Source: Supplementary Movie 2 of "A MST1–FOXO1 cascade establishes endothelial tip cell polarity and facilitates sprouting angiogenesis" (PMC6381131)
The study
The authors ask how endothelial cells at the front of growing blood vessels are directed into avascular, low-oxygen tissue. They study the kinase MST1 and the transcription factor FOXO1, in mouse vessels and in cultured human umbilical vein endothelial cells (HUVECs).

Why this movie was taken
It is part of a wound scratch assay comparing HUVECs given control siRNA, siRNA against MST1 or siRNA against FOXO1. The label in the frames, siMST1, marks this as the MST1 knockdown. Cells were transfected, seeded to confluence 48 h later, left 24 h to adhere, then scratched with a 200 µl pipette tip and washed twice. It is a single phase-contrast view with no fluorescent marker; the scratch gap runs vertically, with cells on both sides. Images were taken every 10 min for 15 h, at 37 °C and 5% CO2, in EGM2 medium. No clock or scale bar is visible in the two frames seen.

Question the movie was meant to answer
How do MST1-depleted endothelial cells at the wound edges behave over 15 h, in shape, direction of movement and closure of the gap?

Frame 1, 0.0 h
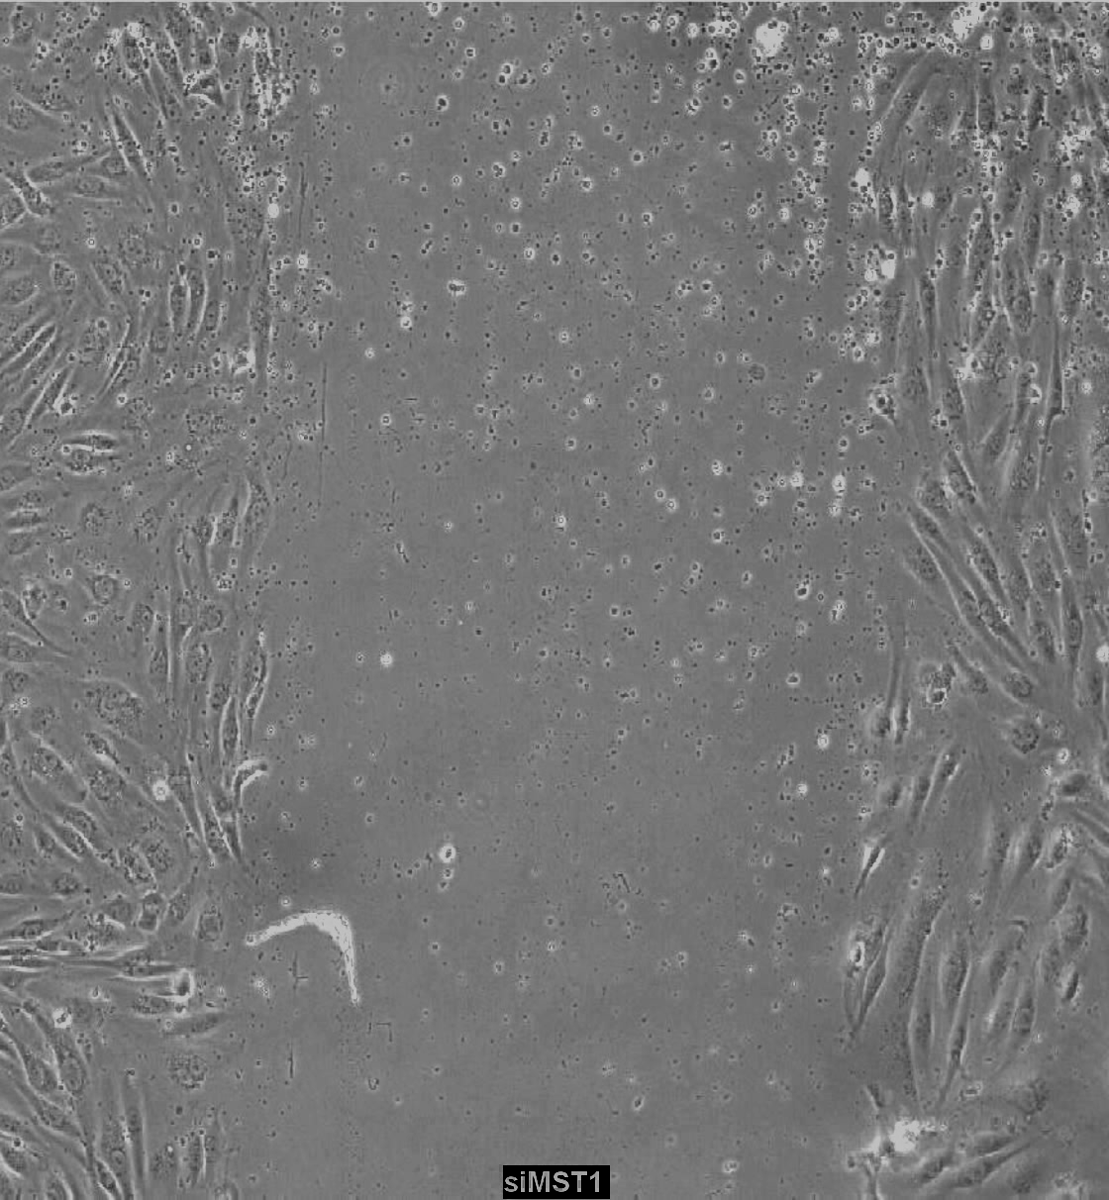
These are human umbilical vein endothelial cells, which normally form a flat sheet held together by VE-cadherin junctions and anchored to the substrate by focal adhesions. In endothelial monolayers generally, losing neighbours on one side releases edge cells from contact inhibition. They extend actin-driven lamellipodia into the space, reorient their front-rear axis and pull followers along through their junctions, while growth factors in a medium such as EGM2 support motility. Here siRNA has depleted MST1, a Hippo-family kinase. In other cell types, MST1 can phosphorylate FOXO factors under oxidative stress and drive them into the nucleus. The experiment probes whether edge cells lacking MST1 can still turn the free edge into directed migration.

For now the two sheets are separated and the wound response has barely begun. The cells are spread and attached, so the knockdown has not prevented adhesion. Many cells near both margins are spindle-shaped and lie along the wound rather than pointing into it, and few broad protrusions reach the gap. This alignment could come from the tip's shear or from packing before the scratch, so it cannot yet be assigned to MST1 loss. A curled, refractile strip beside one margin is probably a torn cell or sheet fragment, and the small particles in the gap are probably mostly scratch debris.

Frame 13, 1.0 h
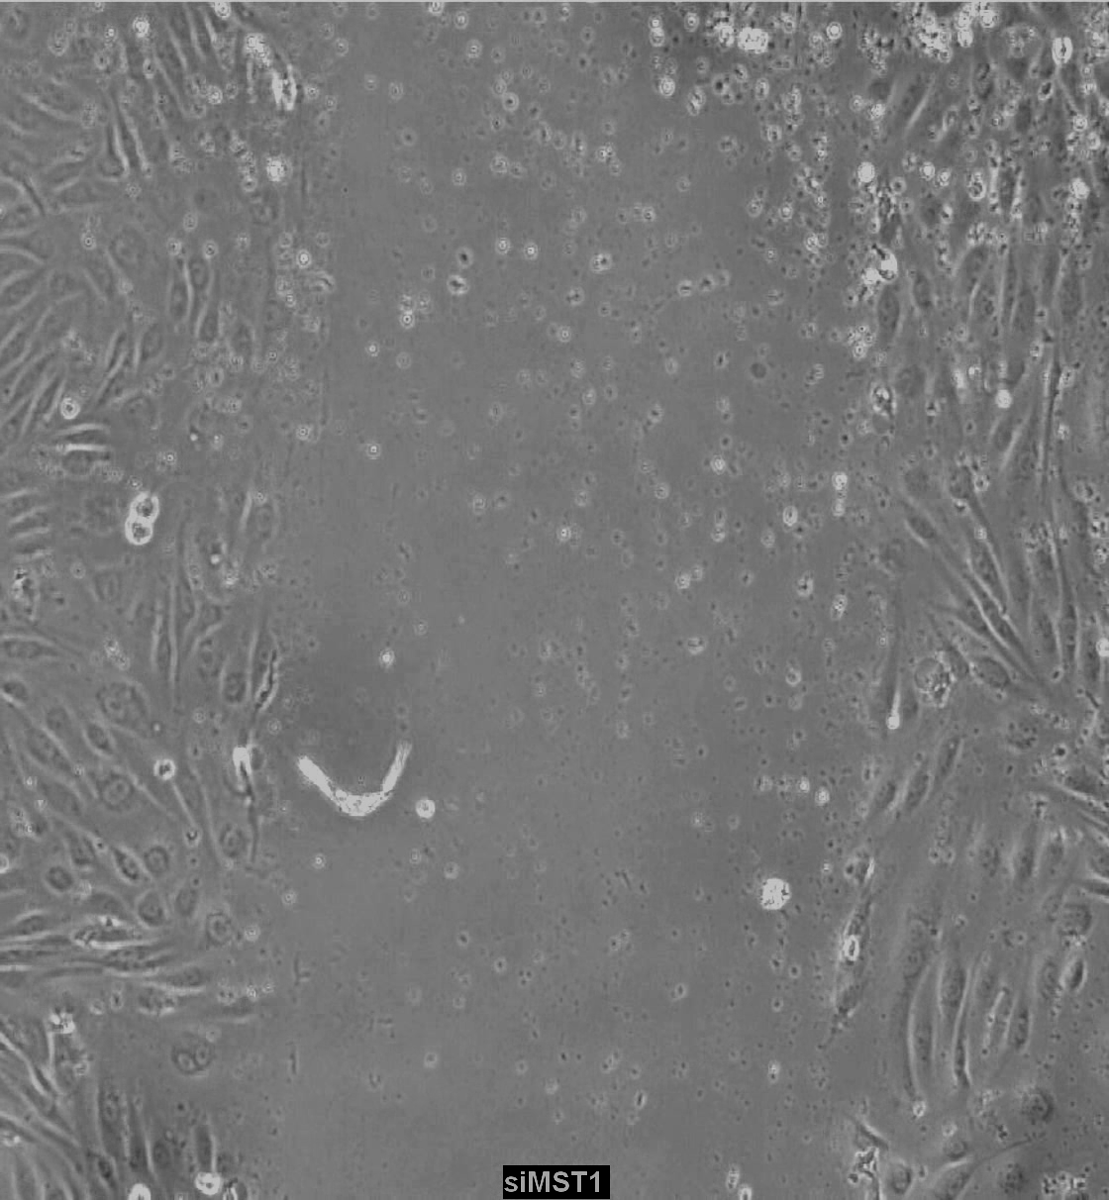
During this first hour the MST1-depleted sheets remain largely in a preparatory phase. Neither margin has clearly advanced, and most edge cells still lie along the wound. In endothelial monolayers generally, cells need time to remodel junctions and adhesions and repolarise before moving together, so this lag does not show a knockdown defect.

Behind one margin, a flat cell rounds up where it lay by about 0.7 h, forms a refractile oval and pinches into a pair by 1.0 h. Rounding in place fits an attached cell releasing its adhesions for mitosis, then splitting by actomyosin-ring cytokinesis. At least some MST1-depleted cells in the sheet can therefore still divide, but one event says nothing about rate and could not explain gap closure.

At the same edge, a damaged-looking cell draws up into a compact refractile stub with a thin trailing tail by about 0.9 h, probably contracting as its adhesions fail. The curled strip rotates and drifts freely, supporting its reading as a torn fragment; another clump drifts into the gap, so neither represents migration.

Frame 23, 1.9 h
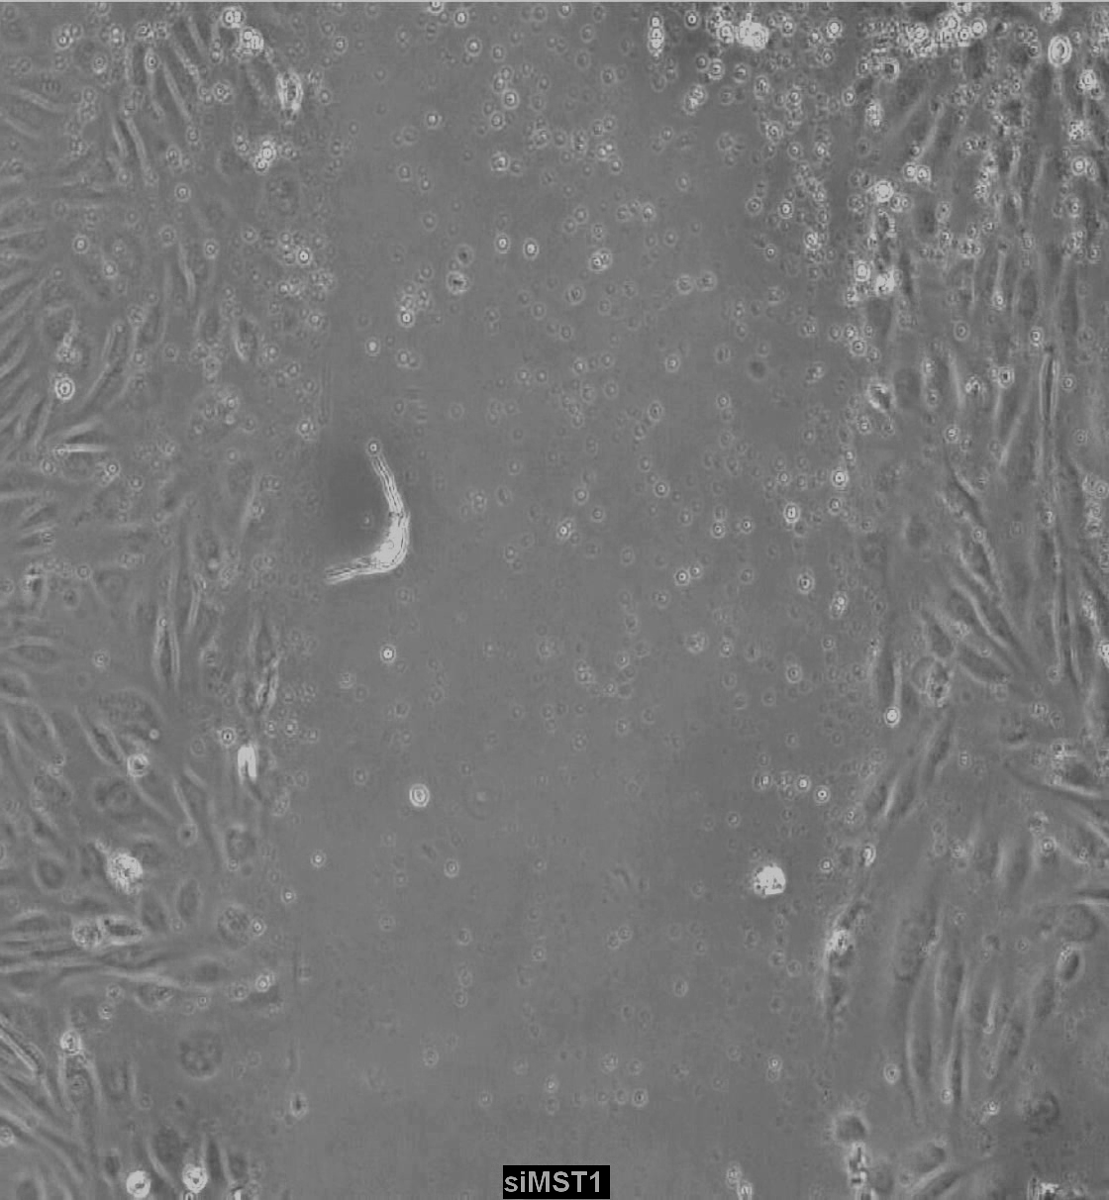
The MST1-depleted sheets still have not turned the free edge into net migration almost two hours after scratching. Both margins hold close to their 1.0 h positions and most edge cells keep their spindle shape along the wound. A few cells at one margin do point toward the gap, but they show no clear advance. Slight defocus could hide thin lamellipodia, so early actin protrusion or repolarisation cannot be excluded. The matched control-siRNA movie also closes almost none of its gap by this time, so the lag itself looks ordinary.

Damaged edge cells change more clearly. The compact stub has lost most of its trailing tail, and a cell at the opposite margin has also drawn in, probably as adhesions fail and the cells contract or die.

The refractile pair loses its brightness by 1.2 h, and two low-contrast bodies then lie at the same two positions; one stays traceable as a flat, dark body through 1.9 h. This fits daughters re-adhering and spreading after cytokinesis. A granular clump appears behind the same margin by 1.7 h, either a dying cell or settled debris.

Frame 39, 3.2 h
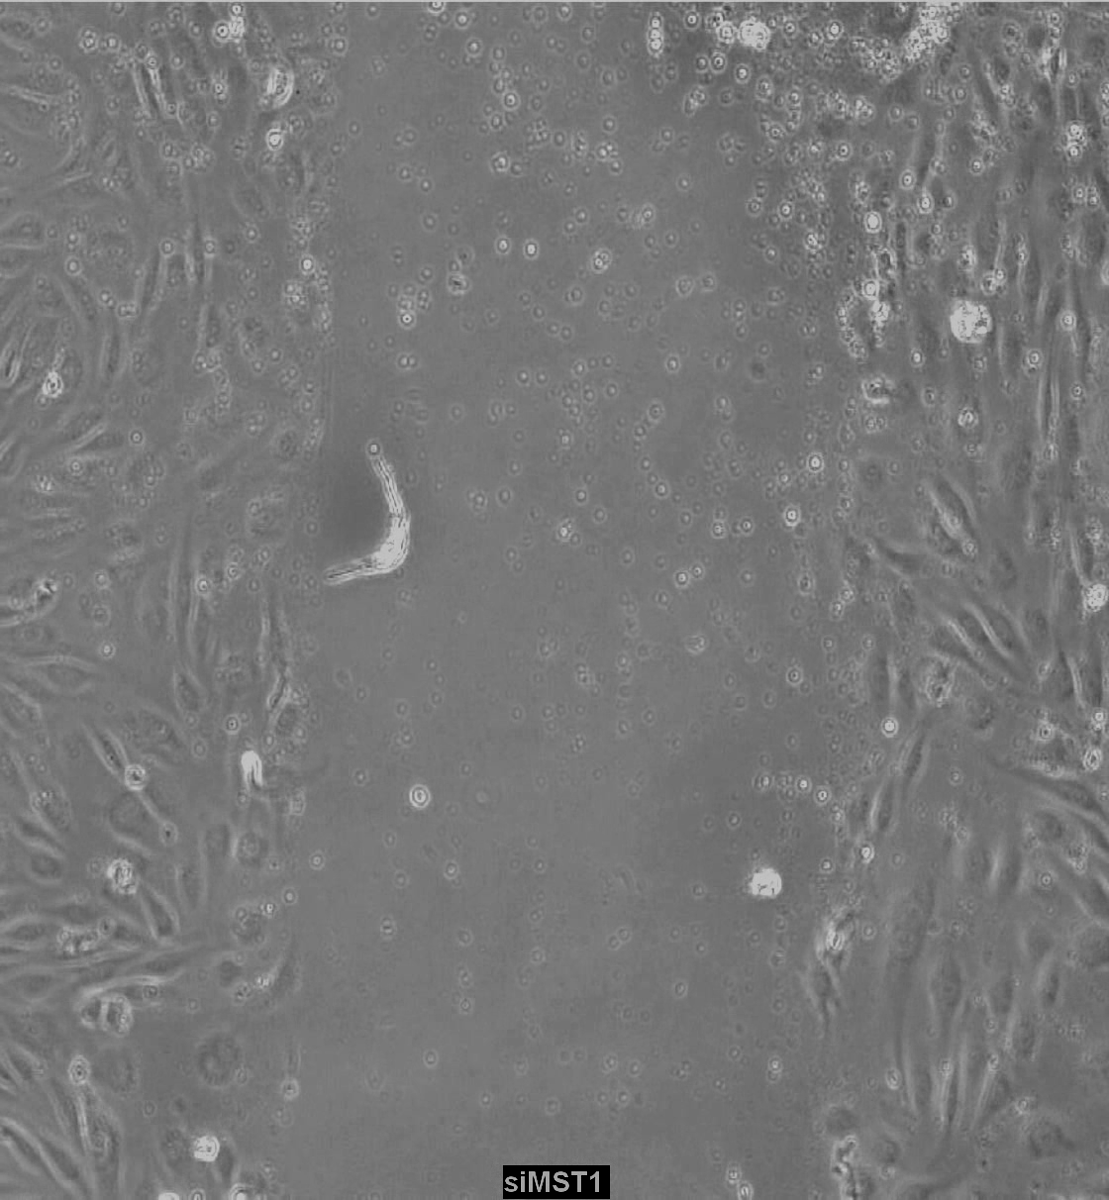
The MST1-depleted sheets are beginning to activate at the wound edge, but locally rather than as a coordinated front. Midway along the margin opposite the curled strip, a few cells now angle toward the gap, and one becomes distinct from about 2.5 h as a tapered body reaching past its neighbours. Nearby, fine particles gather into an arc by 2.8 h that persists, probably marking the rim of a spreading cell whose thin lamellipodium sweeps up debris. Actin protrusion is the likely driver, so at least some cells can still respond to free space. Most others remain aligned along the wound, and the gap has hardly narrowed.

The drawn-in edge cell lower on this margin has extended a tapered process again, so my suggestion that it was failing or dying now looks less likely for that cell; the compact stub across the gap remains refractile and has not respread. The large refractile clump crossing the sheet after 2.5 h is probably floating cells or debris, because it moves far too fast for crawling.

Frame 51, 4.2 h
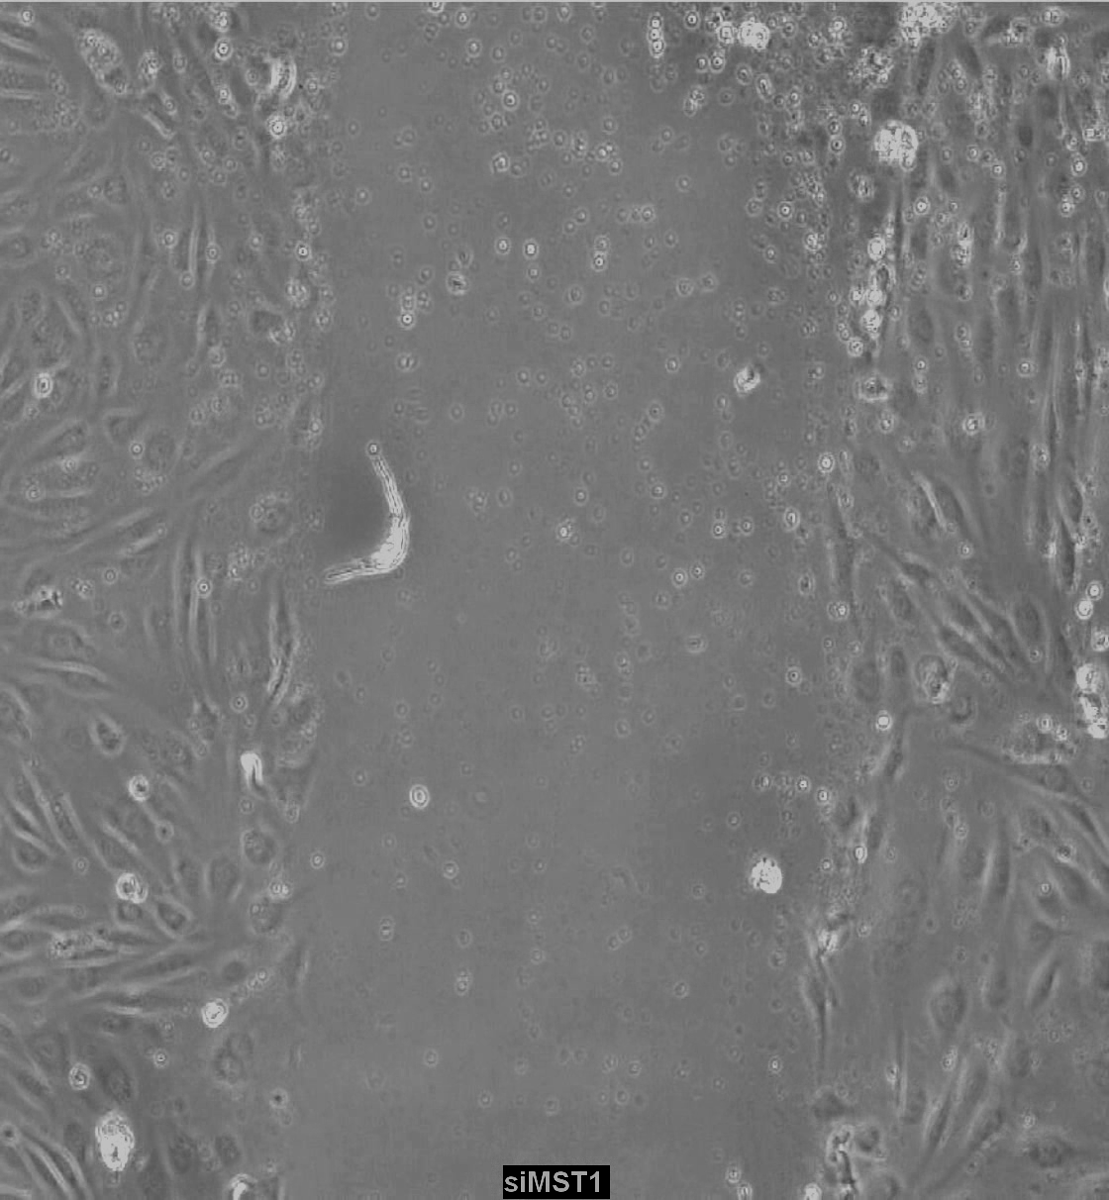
MST1-depleted edge cells keep repositioning one at a time, with still no coordinated front. Beside the tapered cell noted earlier, a neighbour emerges at the gap by about 3.7 h, but it stretches along the wound. It lies where the debris arc was, so that arc probably marked this narrow cell rather than the rim of a broad lamellipodium. A little lower, spindle cells creep slightly toward the gap, and the edge cell with the regrown process stays extended. Across the gap, a cell below the strip looks broader, probably through actin-driven spreading. These cells can therefore remodel their adhesions and shape, but shape change outpaces directed advance and the gap barely narrows. The matched control-siRNA cells have already closed about a fifth of their gap by now, so this delay exceeds what that movie shows as ordinary early behaviour. With one field per condition, weakened polarity after MST1 loss remains an inference.

The refractile clump and a rounded body behind the opposite margin drift the same way along the wound, consistent with loose material carried by medium flow.

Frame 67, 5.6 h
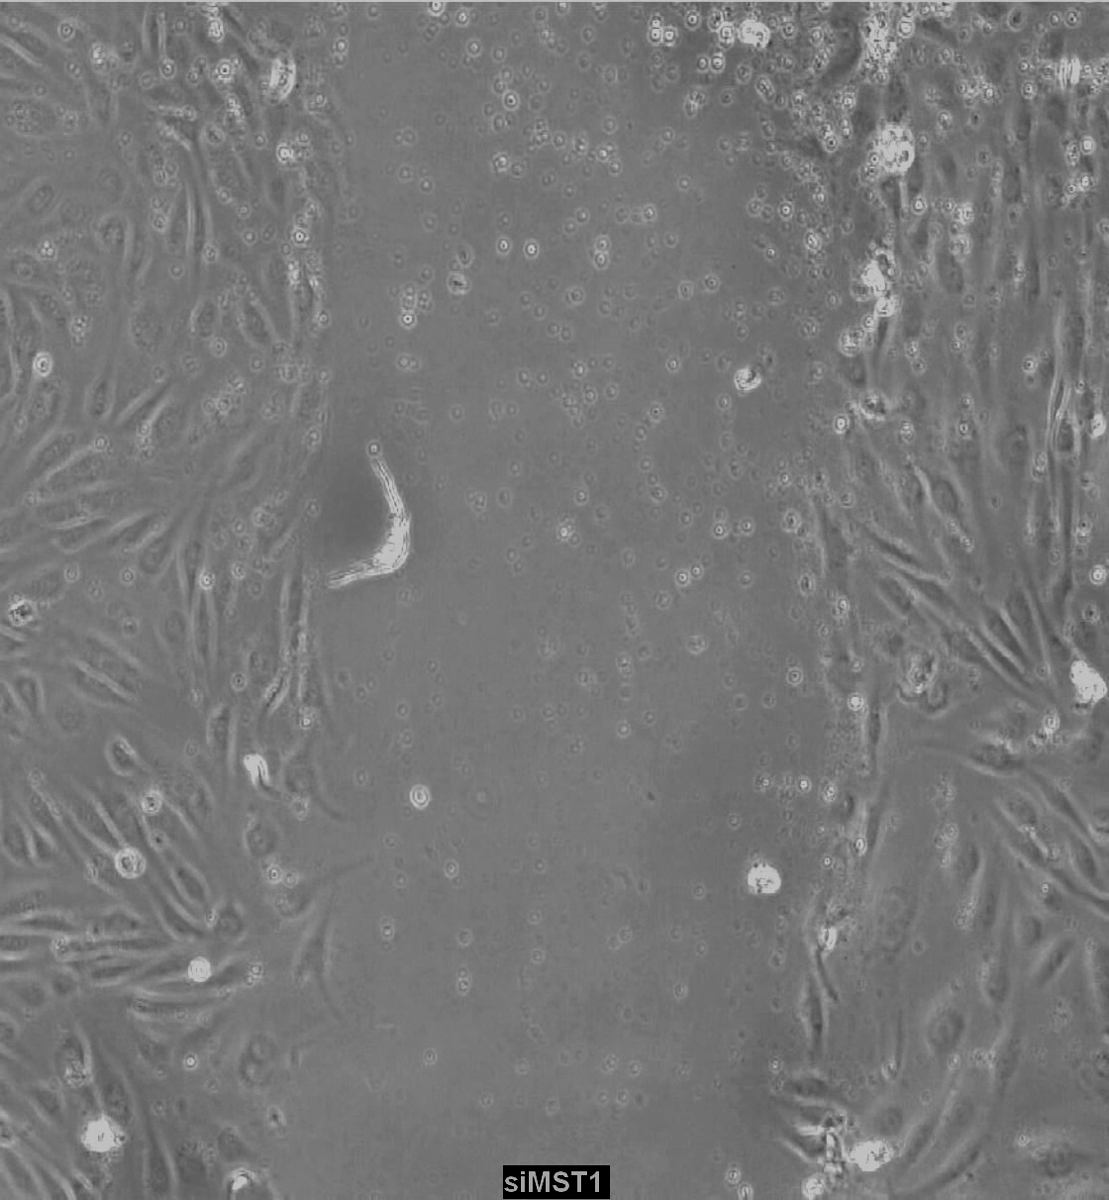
The MST1-depleted cells are now sending protrusions into the gap at several separate sites, the clearest leading-edge activity so far. On the strip side, a low-contrast lower edge cell pushes a long, thin process into the space from about 5 h, while its lower neighbour spreads into a thin crescent lying mostly along the wound. Above them, next to the compact stub, another thin curved margin has advanced. All are probably actin-driven protrusions gaining new adhesions. Debris in the gap has stayed put, so this is real cell movement rather than image drift.

Opposite, the angled spindle cells keep their fan-like arrangement behind an edge cell stretched along the wound. Below them, cells that lay in parallel rows loosen and several become broad and flat, so the sheet remodels without moving its edge. Near the bottom, late in the interval, several short processes splay toward the gap from a clump that was refractile, probably from cells respreading beneath it.

MST1-depleted cells can therefore still protrude toward free space, but cell bodies follow little, and the gap has narrowed by only about a tenth. The matched control has closed nearly two-fifths by now, which supports weak follow-through in this field.

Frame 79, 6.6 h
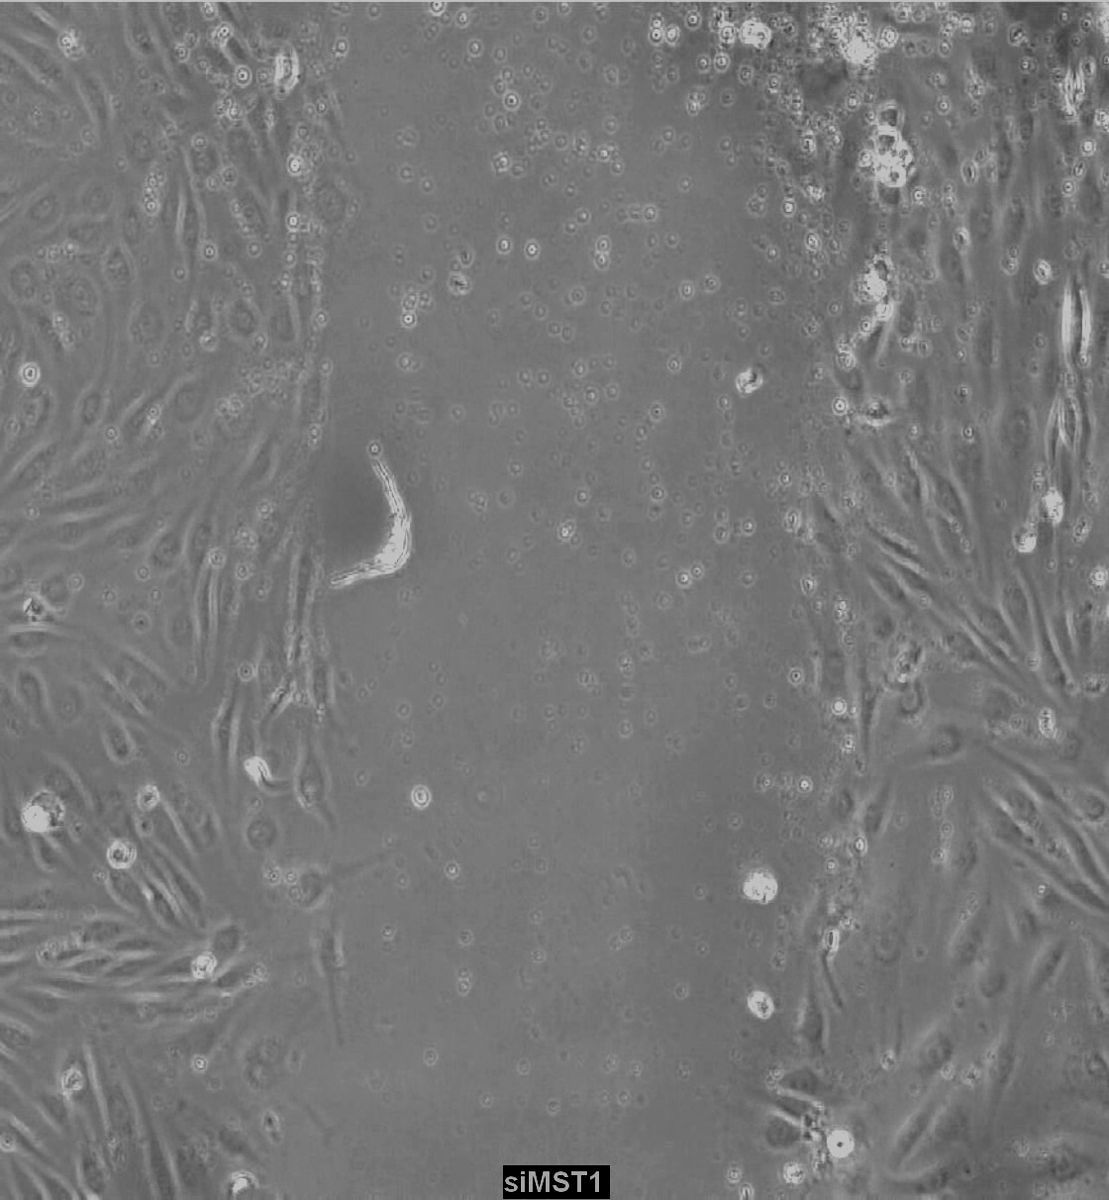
The MST1-depleted edge cells are turning some of last hour's protrusions into cell-body movement, but the direction still varies from cell to cell. On the strip side, the body of the cell beside the compact stub now lies within its formerly thin, advanced margin. Lower down, the cell pointing a tapered process into the gap has kept it, and its body is clearer. This fits new adhesions holding while actomyosin draws the body forward. Its crescent-shaped neighbour instead narrowed early in the interval into a spindle with a long process along the wound, so that protrusion did not commit to the gap.

Opposite, the fan of spindle cells shows little net advance. Deeper in this sheet, two long cells became brightly refractile from about 6.2 h, probably by thickening or partly retracting.

A rounded body that left the lower margin between 6.1 and 6.2 h was probably loose; like the refractile bodies moving over both sheets, it travelled too fast for crawling. The gap has lost only about a tenth of its area, while the matched control has lost over two-fifths; one field each cannot settle how much of that difference MST1 loss explains.

